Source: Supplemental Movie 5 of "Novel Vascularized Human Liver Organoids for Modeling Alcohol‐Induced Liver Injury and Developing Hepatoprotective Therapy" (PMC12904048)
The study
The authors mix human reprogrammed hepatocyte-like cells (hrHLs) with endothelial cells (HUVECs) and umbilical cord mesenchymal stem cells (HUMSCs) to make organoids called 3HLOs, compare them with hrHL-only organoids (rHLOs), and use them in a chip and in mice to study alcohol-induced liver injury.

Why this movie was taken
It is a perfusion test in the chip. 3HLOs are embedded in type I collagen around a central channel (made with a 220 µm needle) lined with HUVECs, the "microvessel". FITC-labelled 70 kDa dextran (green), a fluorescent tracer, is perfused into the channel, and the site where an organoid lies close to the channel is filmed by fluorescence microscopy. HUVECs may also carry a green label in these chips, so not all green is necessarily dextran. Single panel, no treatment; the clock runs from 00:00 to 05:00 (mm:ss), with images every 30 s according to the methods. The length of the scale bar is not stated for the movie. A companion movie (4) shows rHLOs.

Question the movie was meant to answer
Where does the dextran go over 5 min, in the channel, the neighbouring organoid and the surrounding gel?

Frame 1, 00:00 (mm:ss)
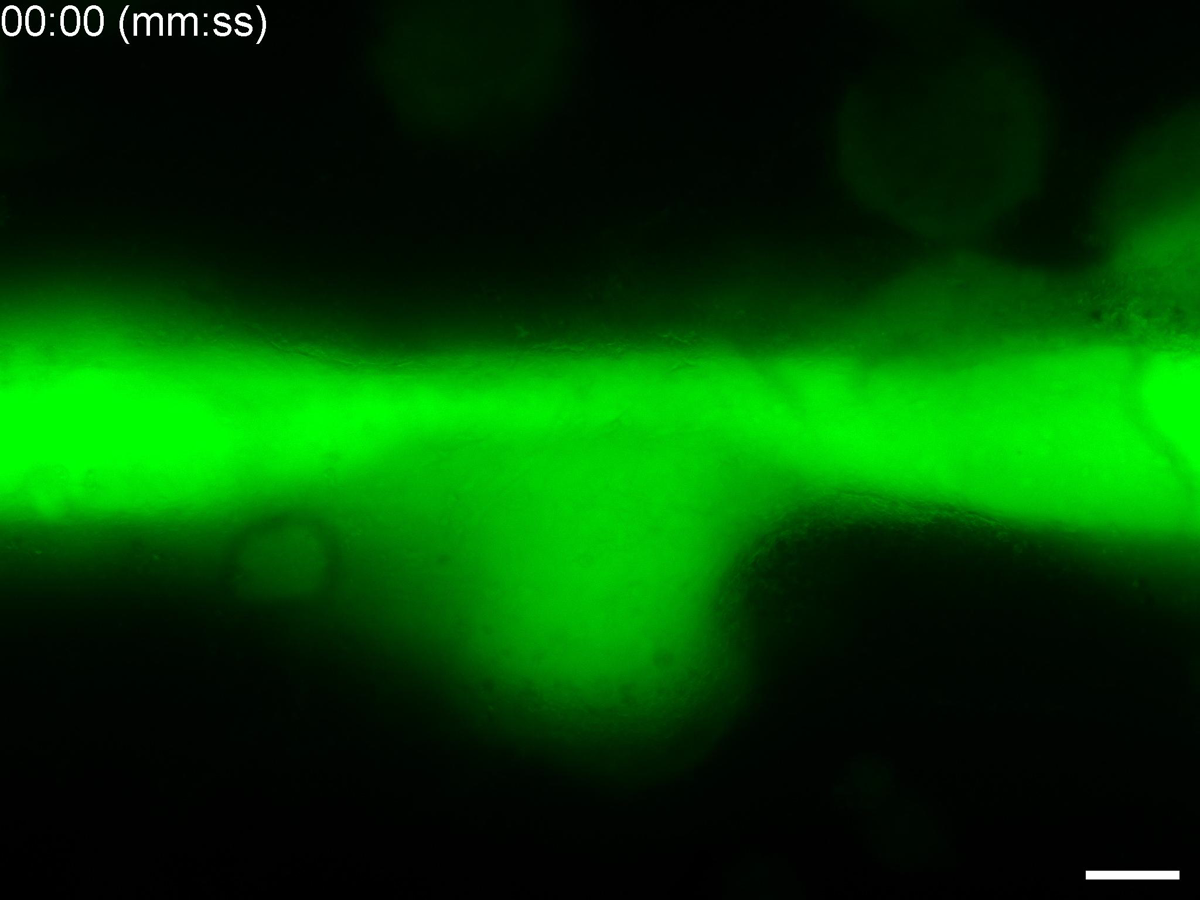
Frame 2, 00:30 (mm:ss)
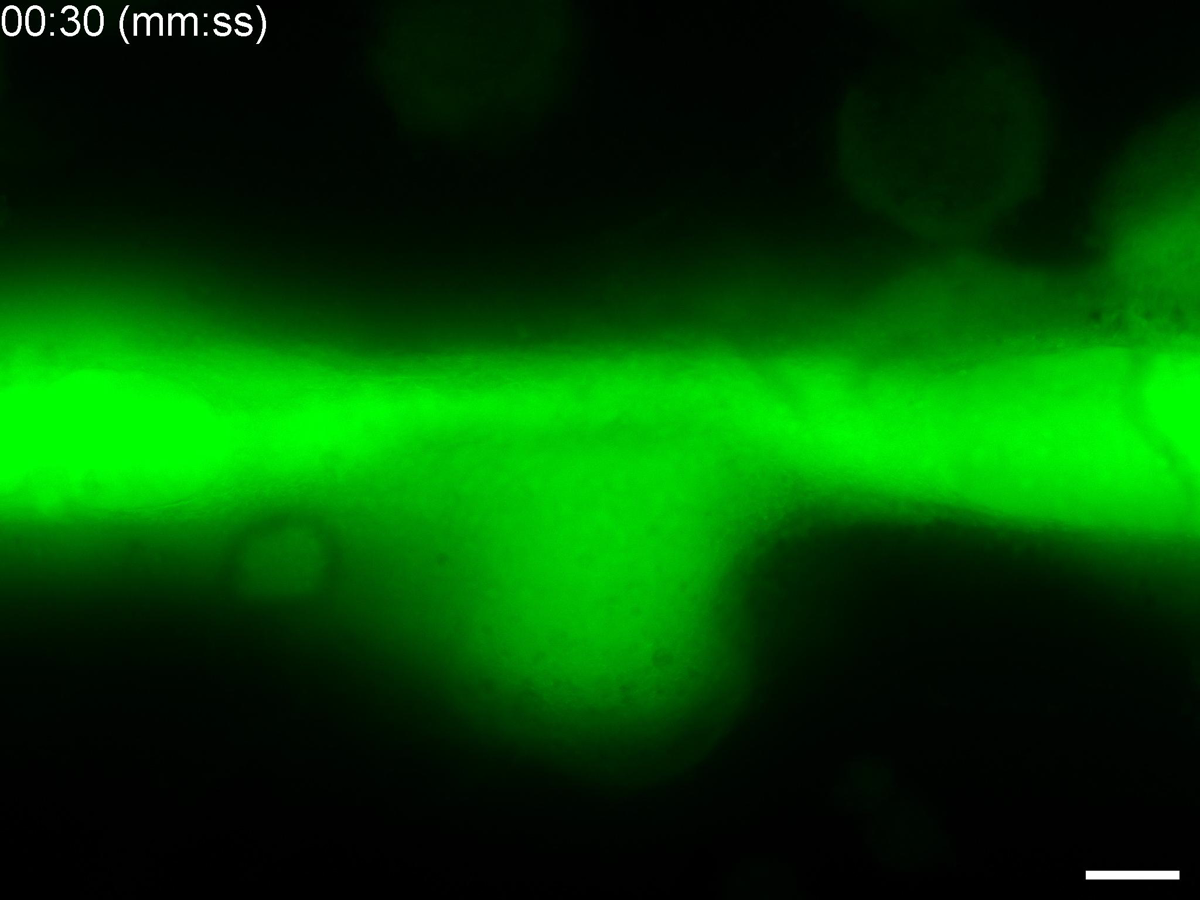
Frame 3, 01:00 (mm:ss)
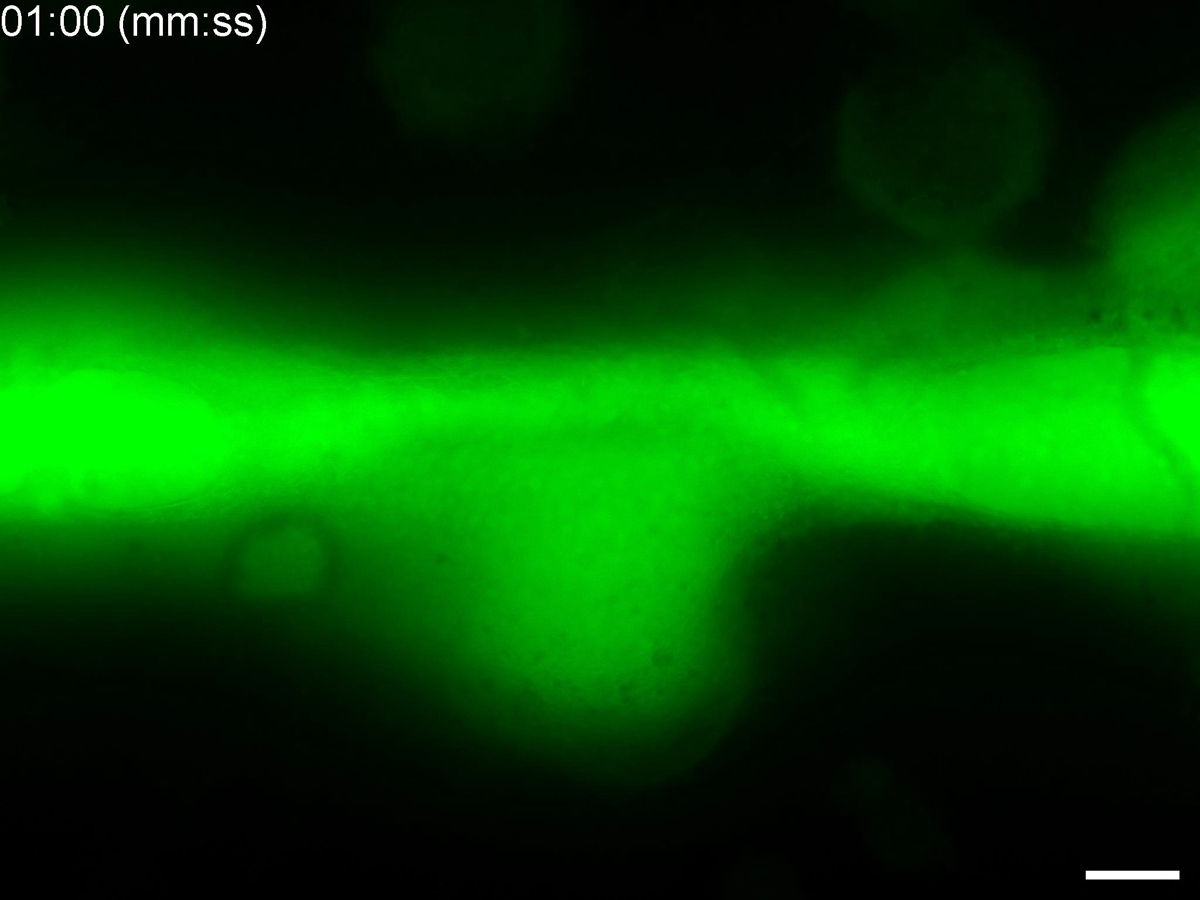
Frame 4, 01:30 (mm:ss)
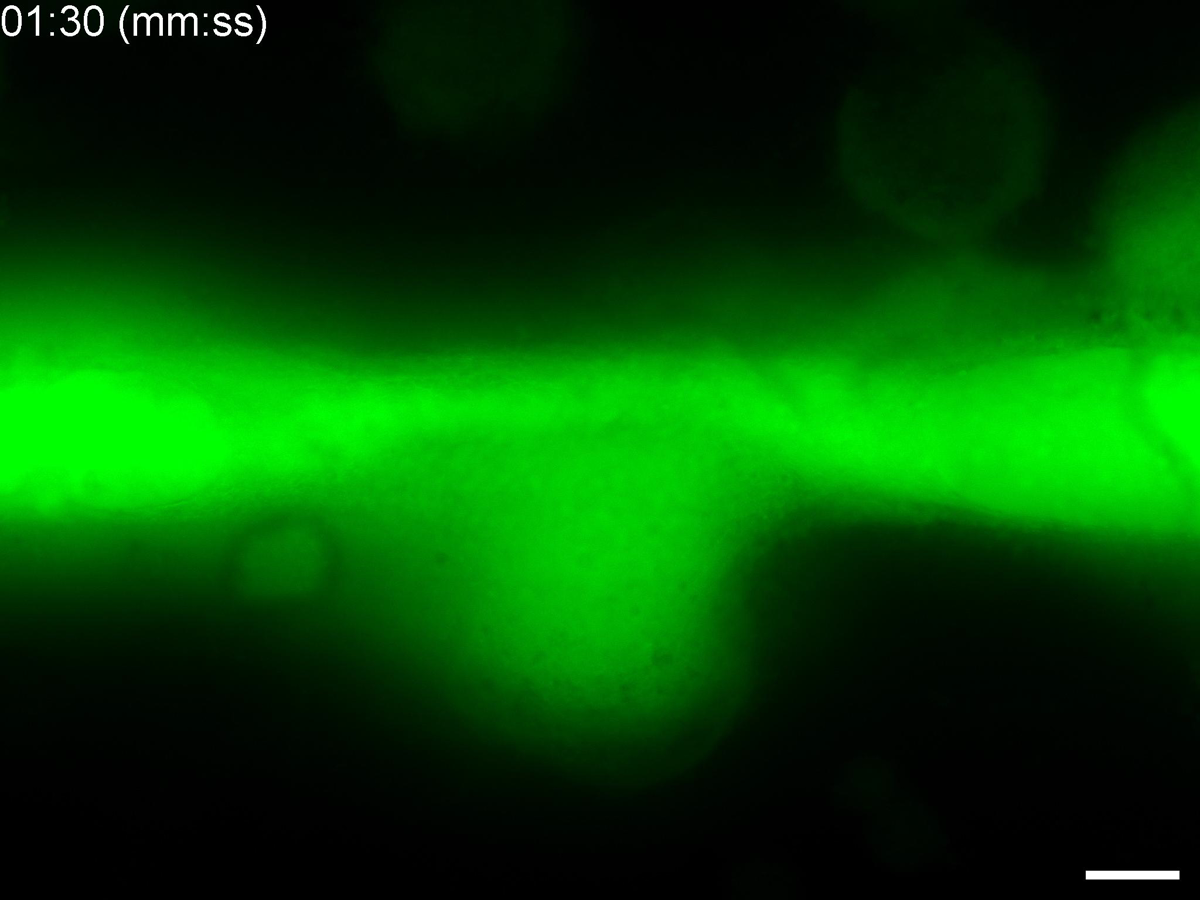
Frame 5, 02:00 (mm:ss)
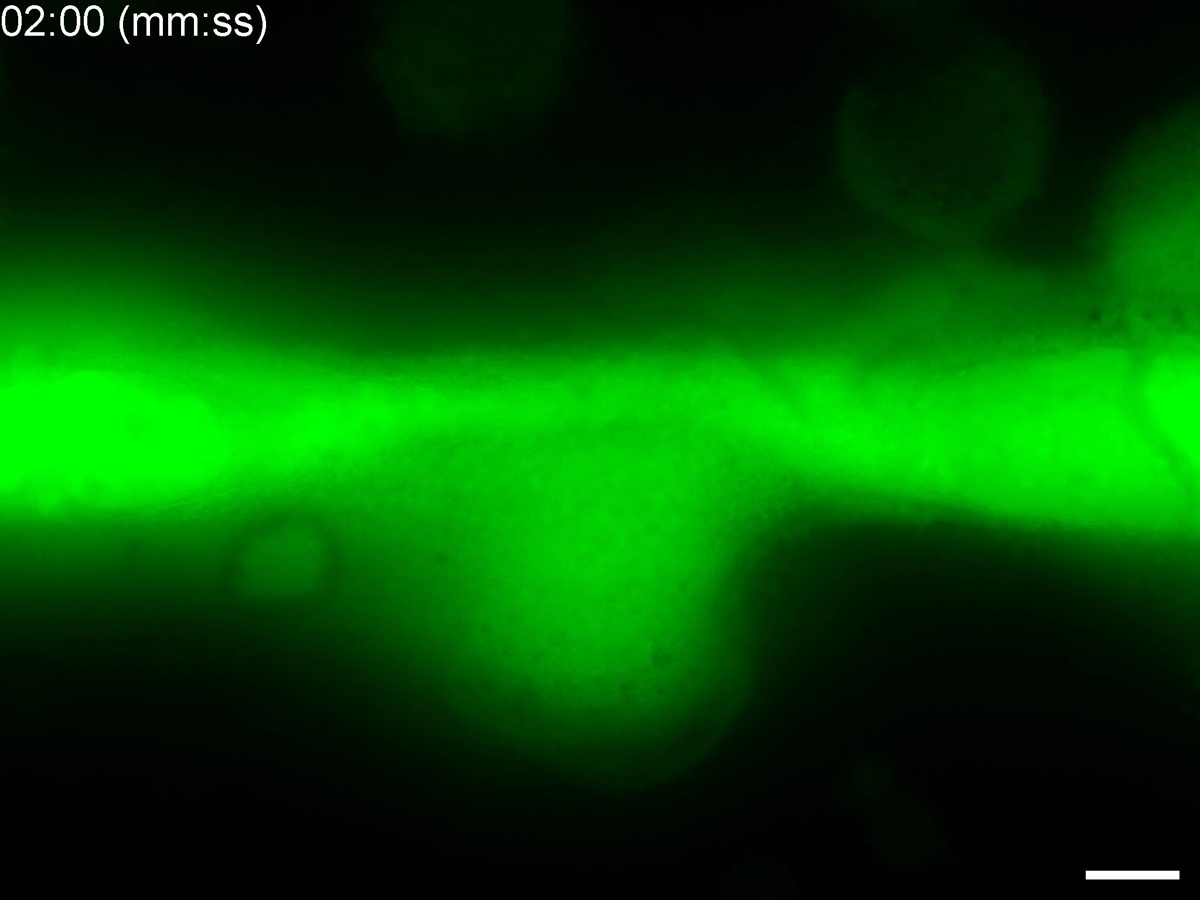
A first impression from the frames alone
The body appears to push into the lumen, so it may meet the perfusate directly rather than through an intact HUVEC lining. Frames: the bright lumen narrows mainly on the side of the body. Its edge arches over the body's channel-facing end, while the opposite wall stays nearly straight. The body's core is bright from clock zero, is steady for 5 min and stays dimmer than the lumen. Established knowledge: a channel moulded around a needle starts with a fairly even width, so a one-sided indentation needs a cause after or during casting. Inference: an organoid pressed against the needle may have been left exposed in the wall, then bulged, swelled or fused into the channel. Fast filling would then report an open tissue face rather than transport across endothelium. A steady level below the lumen would fit a partial accessible volume (cells excluding 70 kDa dextran), but also a thinner optical path or a side pocket.

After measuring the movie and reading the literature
Liver organoid bulges into its feeding vessel
At the one filmed site, the liver organoid that fills with dye appears to bulge into the artificial vessel where the vessel's own cell lining is interrupted, so fast filling does not by itself prove capillary connections; whether other endothelial cells cover the bulge was not tested.

The decisive test, an optical section of the organoid face with a junction stain, does not exist in these files. What follows rests on one 3HLO site (1 of 1) and one control movie.

A channel cast around a needle should be an even tube, and in the hepatocyte-only movie it is: 150 +/- 6 px with no dent. In the 3HLO movie the bright lumen shrinks from about 150-180 px at the ends to about 75 px at the body's shoulder, and its lower edge arches over the body. The far wall bows 20-27 px, so mild tapering is present too, and the brightness step over the middle of the body is weak. The body core stays within 187-194 counts from clock zero, about 0.82 of the right-hand lumen, while gel slowly brightens. The observation holds. Frames 7 and 8 are near-identical despite different clock labels, which does not affect it.

The bright-field image of the same site shows a solid dark organoid below the wall and a broad dark cap inside the channel. Histology of another sample shows solid tissue in the lumen. An empty pocket is unlikely.

What looks, by eye, like the same site appears in the growth series: straight channel and continuous magenta lining on Day 1, a notch on Day 5, a wide gap by Day 11. So the protrusion arose in culture, not at casting. Its cause is untested.

Does perfusate meet bare tissue? The channel's own lining is interrupted there, as far as widefield can tell. The authors say organoid-derived HUVECs take over, and read immediate filling as anastomosis with an intact barrier. The movie resolves no vessels in the body. Against an open face, dye beyond the organoid hardly increases: tip 86 to 102, gel to its right 7 to 22, while the larger gel rise is far left. A second organoid at the right edge brightens only gradually. I put the open face at 30%. Filling preceded the first frame, so its route and speed were not recorded. Green label in organoid HUVECs probably adds little, since an off-channel organoid is about ten times dimmer.

The protrusion is in the source figures and drawn in Fig 2L. Only the caution is additional: the site that fills fast is one whose original wall is interrupted. Nearest opened work shows spheroids invading needle-cast vessels and channel HUVECs entering organoids. A confocal stack with CD31, VE-cadherin and dextran, started before dye arrives, would decide.

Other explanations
1) Anastomosis with a relined face (authors' view). For: organoid-derived green HUVECs at the contact site (Figs 2G-I), immediate filling, little dye beyond the organoid. Against: the movie resolves no vessels inside the body, only diffuse signal with small dark spots. Untested at junction level. About 45%; can coexist with protrusion.
2) Organoid exposed at casting by touching the needle. Against: Day 1 channel in Fig 2G is straight with magenta continuous along the contact edge (widefield, identity of site by eye). About 10%.
3) Empty side pocket. Against: dark solid organoid in bright field at this site; HE of another sample is solid. Under 5% as the whole explanation; clefts or a film around the organoid remain possible.
4) Green label in organoid HUVECs. For: bright green core in Fig 2G, and no pre-dye frame. Against: the contact organoid is not obviously brighter than neighbours in the Day 11 green panel, but in the movie is about 10 times one off-channel organoid after background (focus may differ). Probably minor.
5) Organoid above or below the channel. Against: bright stream bends around the cap; Figs 2G,J. Widefield cannot exclude lumen dye above or below the dome, so the dome's own brightness is uncertain; the body below the wall is less affected.
6) Channel contraction. Mild tapering and 20-27 px bowing of the far wall are measured, but contraction alone does not give the dark cap.

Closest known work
Nearest is the source itself, PMC12904048 (opened): same protrusion and gap, read as anastomosis. What is left as new is only the caution that filling may pass an open face; it is untested.
PMC7677310 (passages opened): needle-cast HUVEC vessel beside tumour spheroids, with vascular invasion patterns and matrix-dependent lumen integrity. Same geometry; tumour cells, and no dextran-filled dome in the passages read.
PMC9712653 (passages opened): channel GFP-HUVECs enter kidney organoids and form open lumens. Supports the anastomosis rival; a porous membrane separates channel and organoid.
PMC10873332 and PMC9519670 (abstract openings only): vascularised spheroids and hepatic grafts on chip; different geometry.
From memory, a lead only: on-chip endothelial ablation by pancreatic cancer and tumour mosaic vessels; searches did not return those papers.

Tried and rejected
Drift, saturation, gain steps and repeated frames as causes of the arch: rejected. Side pocket: rejected as a whole explanation by bright field. Casting exposure: opposed by Day 1 images. Green cell label as main source: opposed by a dim neighbour. A thin dim line between lumen and body as a cell layer: a dip of only about 3-7% at x=560-700, not traceable elsewhere, so not usable either way. Pixel registration of figure to movie was not possible because figure files were not in the sandbox; alignment is by eye.

